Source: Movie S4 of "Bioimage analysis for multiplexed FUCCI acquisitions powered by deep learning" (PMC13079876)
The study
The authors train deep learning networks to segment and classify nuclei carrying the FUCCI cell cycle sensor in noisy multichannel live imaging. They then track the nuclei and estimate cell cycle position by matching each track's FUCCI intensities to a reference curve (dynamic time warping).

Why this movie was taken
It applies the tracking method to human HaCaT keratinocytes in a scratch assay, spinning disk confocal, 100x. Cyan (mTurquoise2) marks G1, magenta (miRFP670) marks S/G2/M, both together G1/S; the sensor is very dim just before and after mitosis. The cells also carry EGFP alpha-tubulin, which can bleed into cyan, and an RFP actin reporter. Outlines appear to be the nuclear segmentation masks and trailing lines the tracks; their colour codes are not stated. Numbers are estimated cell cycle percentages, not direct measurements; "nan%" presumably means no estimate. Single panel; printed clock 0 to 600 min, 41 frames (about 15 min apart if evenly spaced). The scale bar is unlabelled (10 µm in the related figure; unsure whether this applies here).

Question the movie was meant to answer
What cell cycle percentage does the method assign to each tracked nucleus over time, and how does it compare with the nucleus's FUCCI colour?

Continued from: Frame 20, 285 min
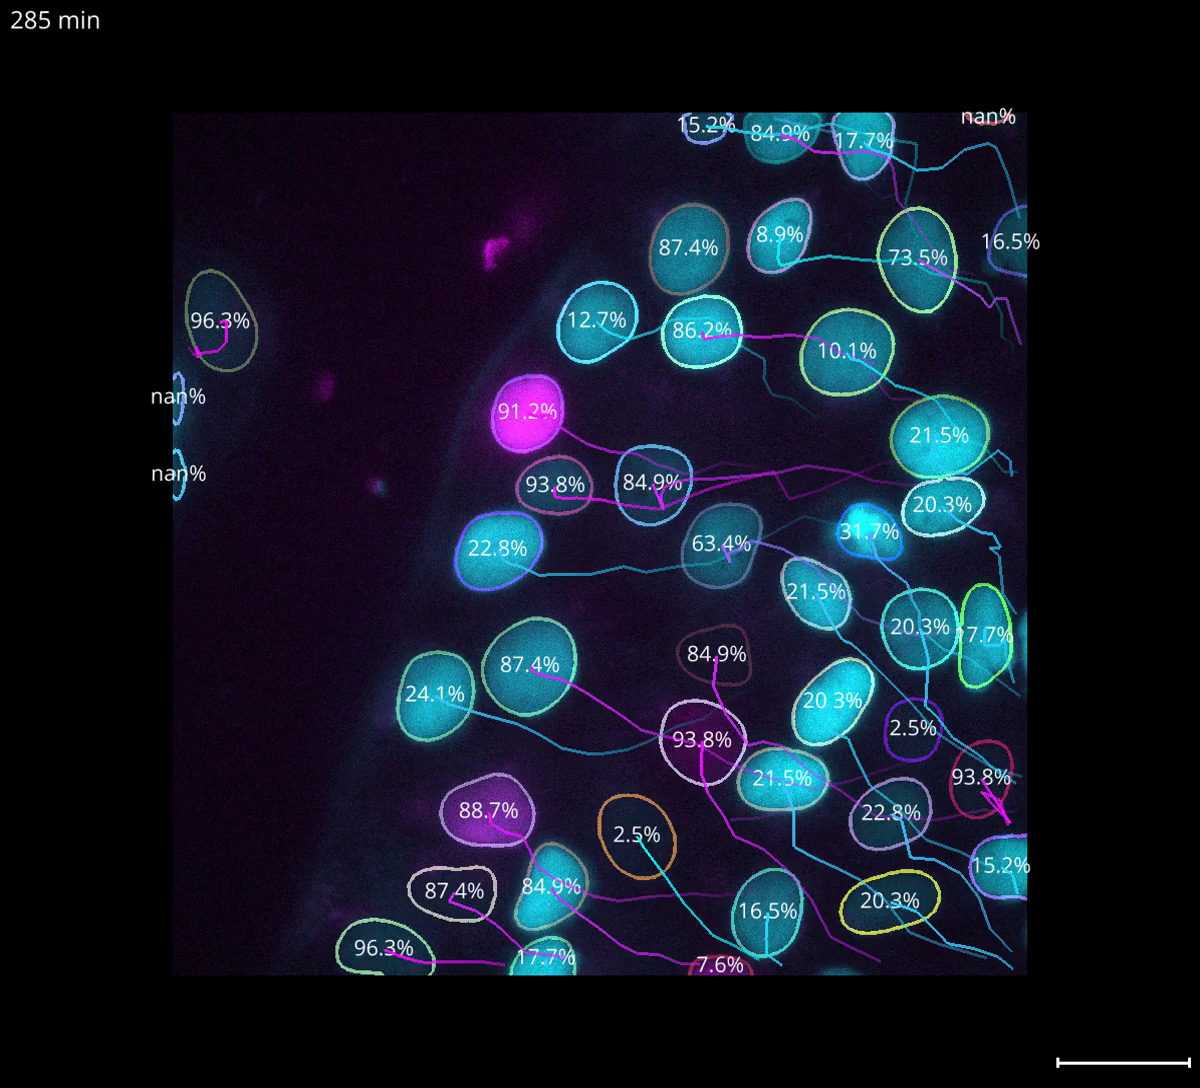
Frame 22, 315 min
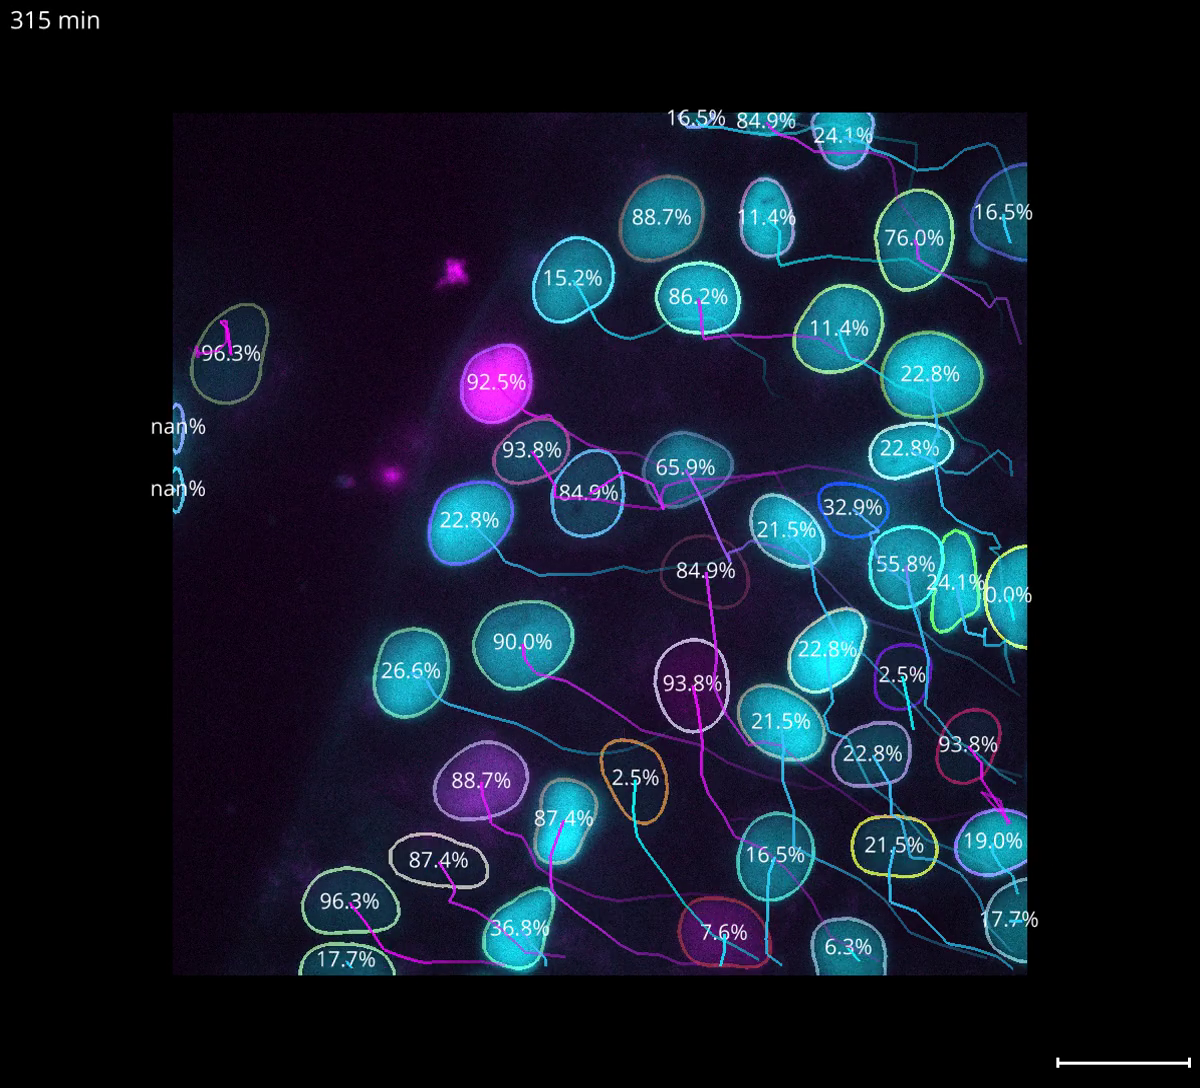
The keratinocyte sheet keeps crawling, with followers now moving faster than leaders: some nuclei behind the front travel about a full diameter, mostly along the margin, while leaders gain roughly half. Cells are probably streaming past one another rather than moving as a rigid block. The opposing-margin nucleus slides the opposite way along its own edge.

The small, bright, irregular nucleus is gone by 300 min, and a dim, smooth oval nucleus carries its 31.7% track. A compact dying or extruded cell may have left the focal plane, the outline passing to a neighbour; a mitotic cell with EGFP-tubulin bleed-through leaving a dim daughter also fits. No sister pair is resolved.

The suspected newborn nuclei deeper in the sheet stay small and dim, so G1 entry is unconfirmed. The bright miRFP670 leader has not divided. One mTurquoise2 nucleus jumps from 21.5 to 55.8% without reporter change, and a nucleus entering with miRFP670 reads 7.6%, both probably matching errors.

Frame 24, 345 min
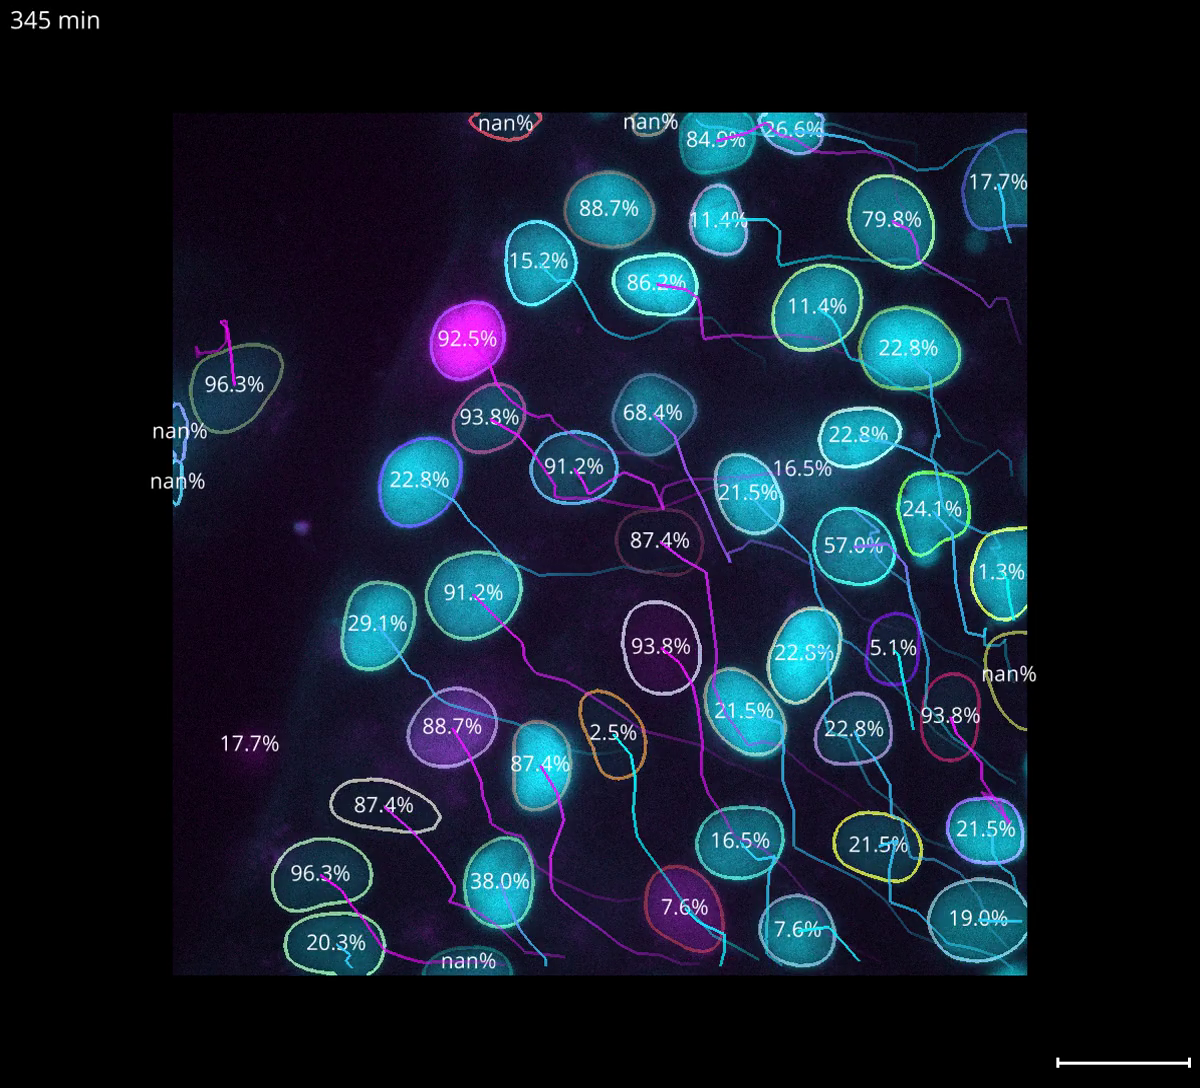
The keratinocyte front now advances faster than most cells deeper in the sheet: many leaders gain roughly half to nearly a full nuclear diameter, both into the gap and along the margin, while many followers gain half or less. My earlier note of followers outpacing leaders was therefore a passing fluctuation, as expected if cells pull ahead and catch up in turn. The opposing-margin nucleus still slides the other way along its edge.

Deeper in, one mTurquoise2 nucleus changes from a narrow strip to a broader, lobed shape as it slips past a neighbour, probably because crowding deforms it. The dim oval nucleus that inherited the irregular cell's track loses its outline within diffuse signal by 330 min, leaving that cell's fate unresolved.

No division is visible. The miRFP670 leader stays bright, so its geminin-type reporter has not been cleared, and its estimate stalls at 92.5%. The newly entered miRFP670 nucleus is now fully in view yet still reads 7.6%, strengthening the case for a matching error.

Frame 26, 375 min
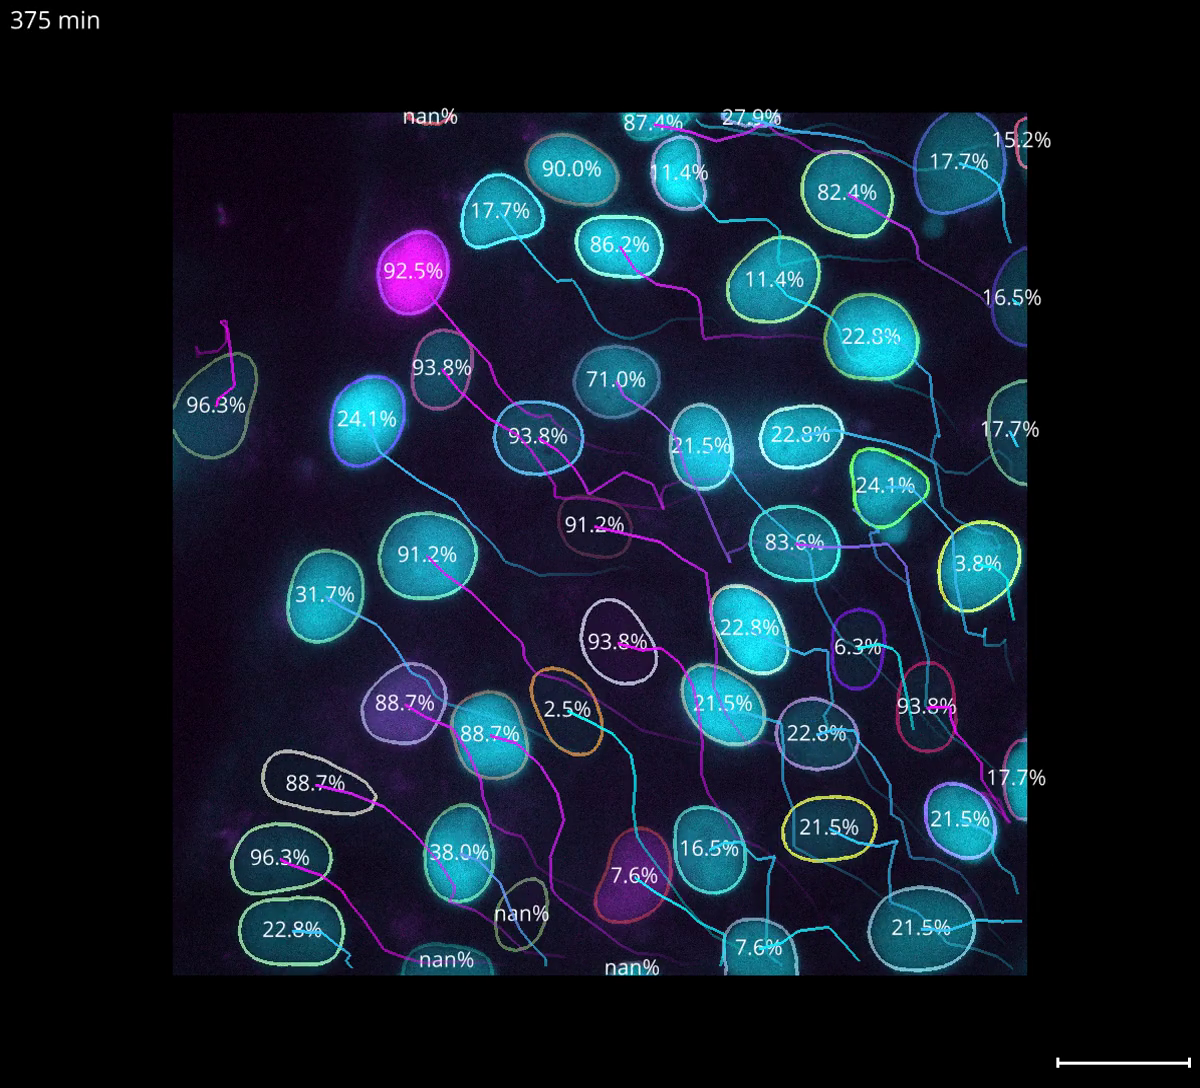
The keratinocyte front keeps pulling ahead of the cells behind it: the fastest leaders gain about a full nuclear diameter, while most cells deep in the sheet gain a half to three-quarters. Free space ahead probably gives leaders more traction and less crowding. The opposing-margin nucleus tilts, elongates and slips along its edge and slightly away from the gap, yet the nearest leader keeps closing on it, so this sheet is doing the closing.

The miRFP670 leader is still bright at 92.5%, so mitotic exit has not happened, and its mTurquoise2 has more than halved since 0 min. The two dim nuclei behind it have about doubled their mTurquoise2 since 135 min, in step and with no miRFP670, which supports sisters in early G1. Both now read 93.8%, a late-cycle value that contradicts this.

Two undivided nuclei, reading 88.7 and 93.8%, are gradually losing miRFP670 and gaining some mTurquoise2 without halving in size. Slow loss of the geminin-type reporter without division is unexpected; bleaching or a mitosis missed above focus could also contribute.

One mTurquoise2 nucleus jumps from 57.0 to 83.6% without reporter change, again favouring a matching error. A nearly dark nucleus newly outlined behind the front shows no division.

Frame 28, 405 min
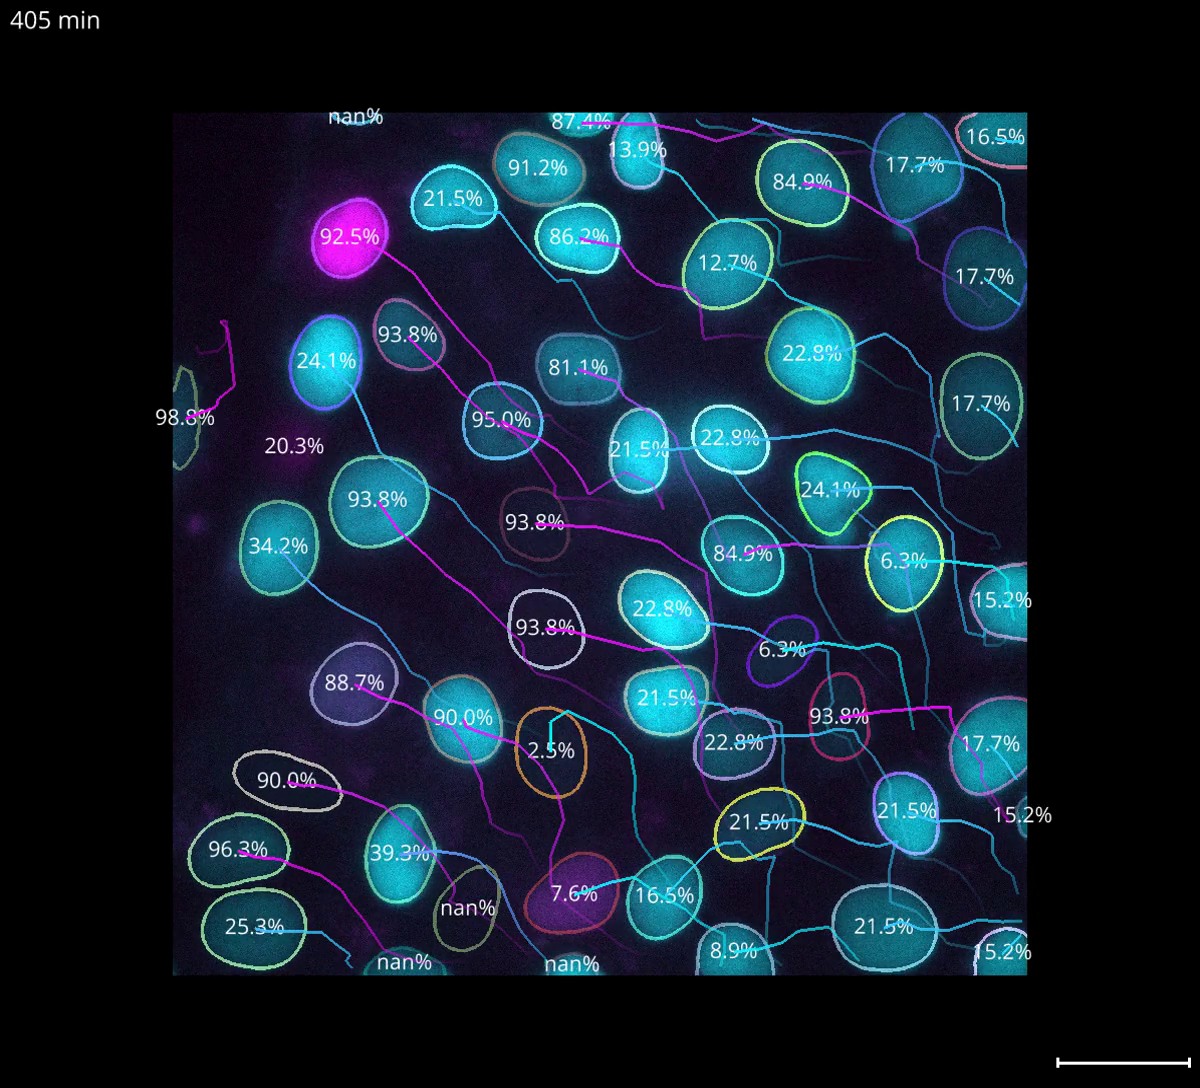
The followers are catching up with the keratinocyte front: several nuclei deep in the sheet travel about a full diameter, mostly straight toward the gap, while leaders gain slightly less and move partly along the margin. The lead reported at 375 min was therefore temporary, as expected if cells speed up in turn. The opposing-margin nucleus slips out of the field, away from the sheet. Its distance to the nearest leader, which had halved between 285 and 375 min, now holds at about two diameters; retreat, pushing or shared drift could explain that.

The miRFP670 leader stays bright at 92.5%, so its geminin-type reporter still shows no APC/C clearance, and no division is visible; its remaining mTurquoise2 keeps fading. Its two dim followers are slightly brighter in mTurquoise2 again, consistent with progress into G1. The undivided 88.7% nucleus loses more miRFP670 and now carries as much mTurquoise2, so its overlap is being crossed from the S/G2/M side.

One mTurquoise2 nucleus jumps from 72.2 to 81.1% without reporter change, and another reaches 93.8%, both probably mismatches. A new 20.3% label marks no distinct nucleus, only faint miRFP670 haze, so it is not evidence of a birth.

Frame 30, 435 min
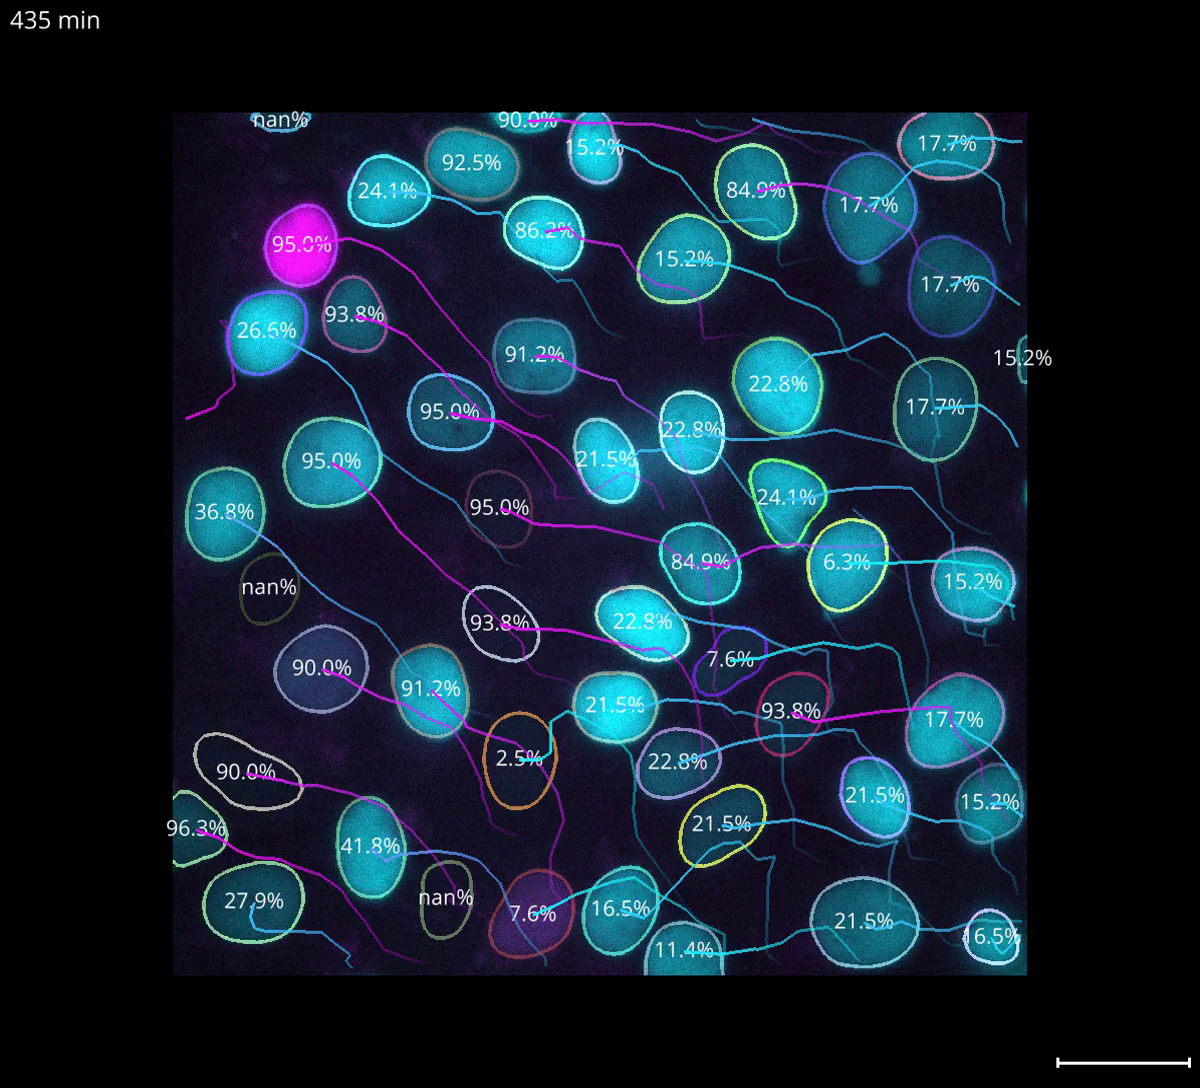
The keratinocytes near the wound edge keep crawling forward, and the leaders flanking the miRFP670 cell gain about four-fifths of a nuclear diameter. Most other nuclei, at the front and deeper in the sheet, gain roughly half, so the front as a whole is not pulling ahead; the fast cells form a local group around the leader. One mTurquoise2 leader now reaches ground the opposing-margin nucleus held earlier. The sheet has therefore gained territory there, though with that neighbour out of view I cannot say whether the gap narrowed.

No mitosis is visible. The bright miRFP670 leader keeps a smooth oval nucleus, so nuclear breakdown and APC/C clearance have not begun. Its two dim followers now hold more than twice the mTurquoise2 they had at 135 min, the steady gain expected of cells moving through G1.

The leader's estimate resumes its climb to 95.0%, but a large mTurquoise2 nucleus and a nearly dark one share that value, so it cannot mark a common phase. The nucleus reading 90.0% carries weak mTurquoise2 and weak miRFP670. It reached this mixture by losing miRFP670 over several hours, so it is not entering S phase from G1, and it has not visibly divided. A newly outlined, almost dark "nan%" nucleus remains unexplained.

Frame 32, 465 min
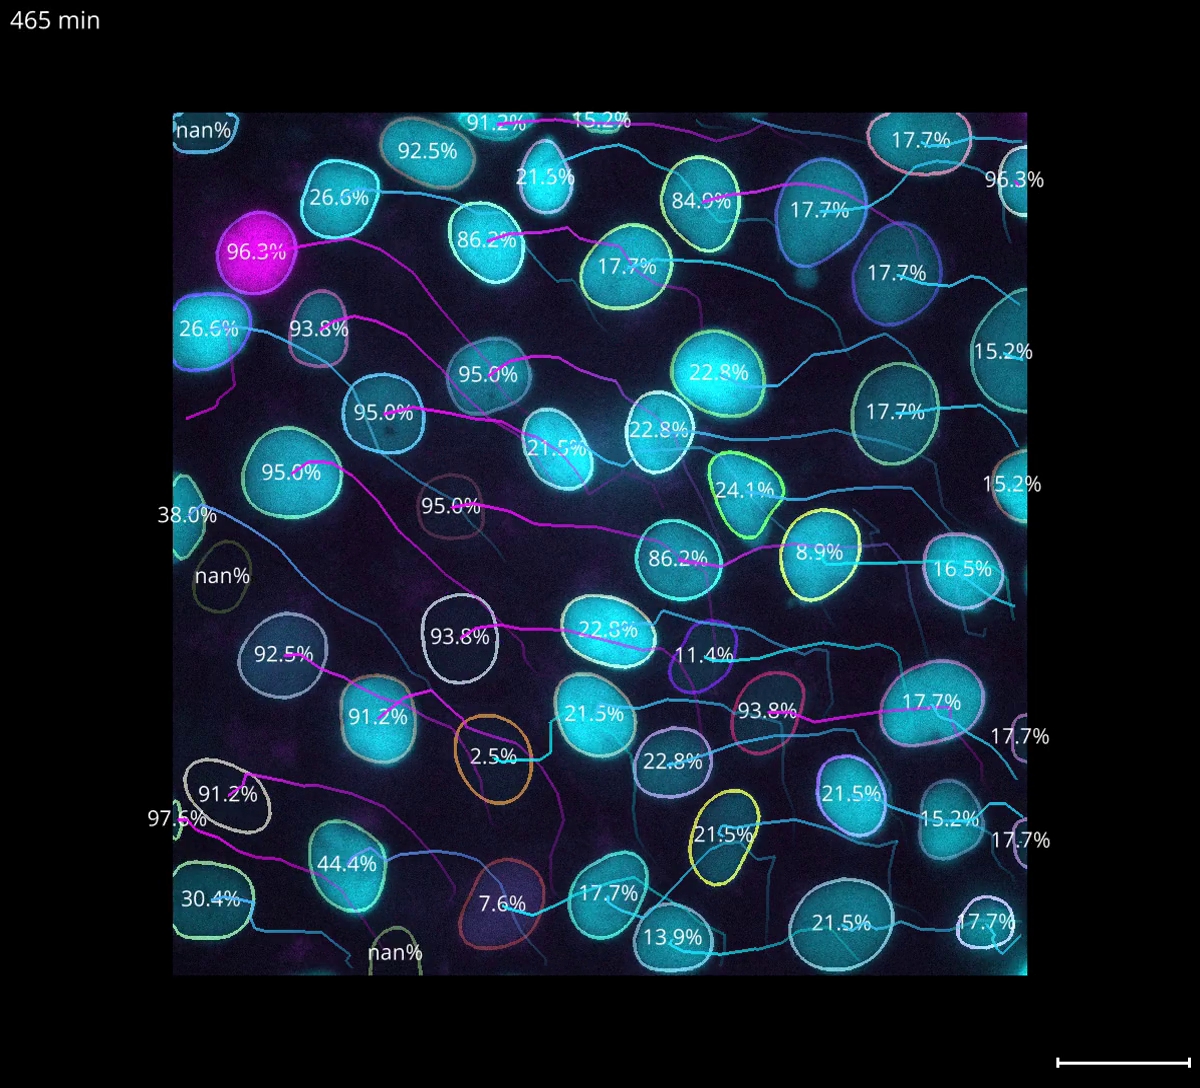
The keratinocyte sheet is moving as neighbouring streams of different speed. Leaders gain about 0.5 to 0.75 of a nuclear diameter, and several nuclei a few rows behind the miRFP670 cell match them, while a patch deep on the other flank gains a third or less, with a few nuclei almost still. Cells pulling on one another through junctions probably move in local groups. Two mTurquoise2 leaders are now crossing the field edge and new nuclei enter behind.

No division is visible. The miRFP670 leader stays bright and smooth at 96.3%, so its geminin-type reporter is uncleared. At about 1.25% per frame, that estimate predicts division within about 45 min, a useful test.

A nearly dark 93.8% nucleus becomes broader and rounder, probably because squeezing relaxes. It and the nucleus now reading 92.5% have lost almost all their miRFP670 over the past hours without halving, and a third, reading 7.6%, is losing its own. All three gain some mTurquoise2, so they drift from S/G2/M toward a G1-like state with no division seen. An mTurquoise2 nucleus jumps from 15.2 to 21.5% without reporter change, probably a matching jump.

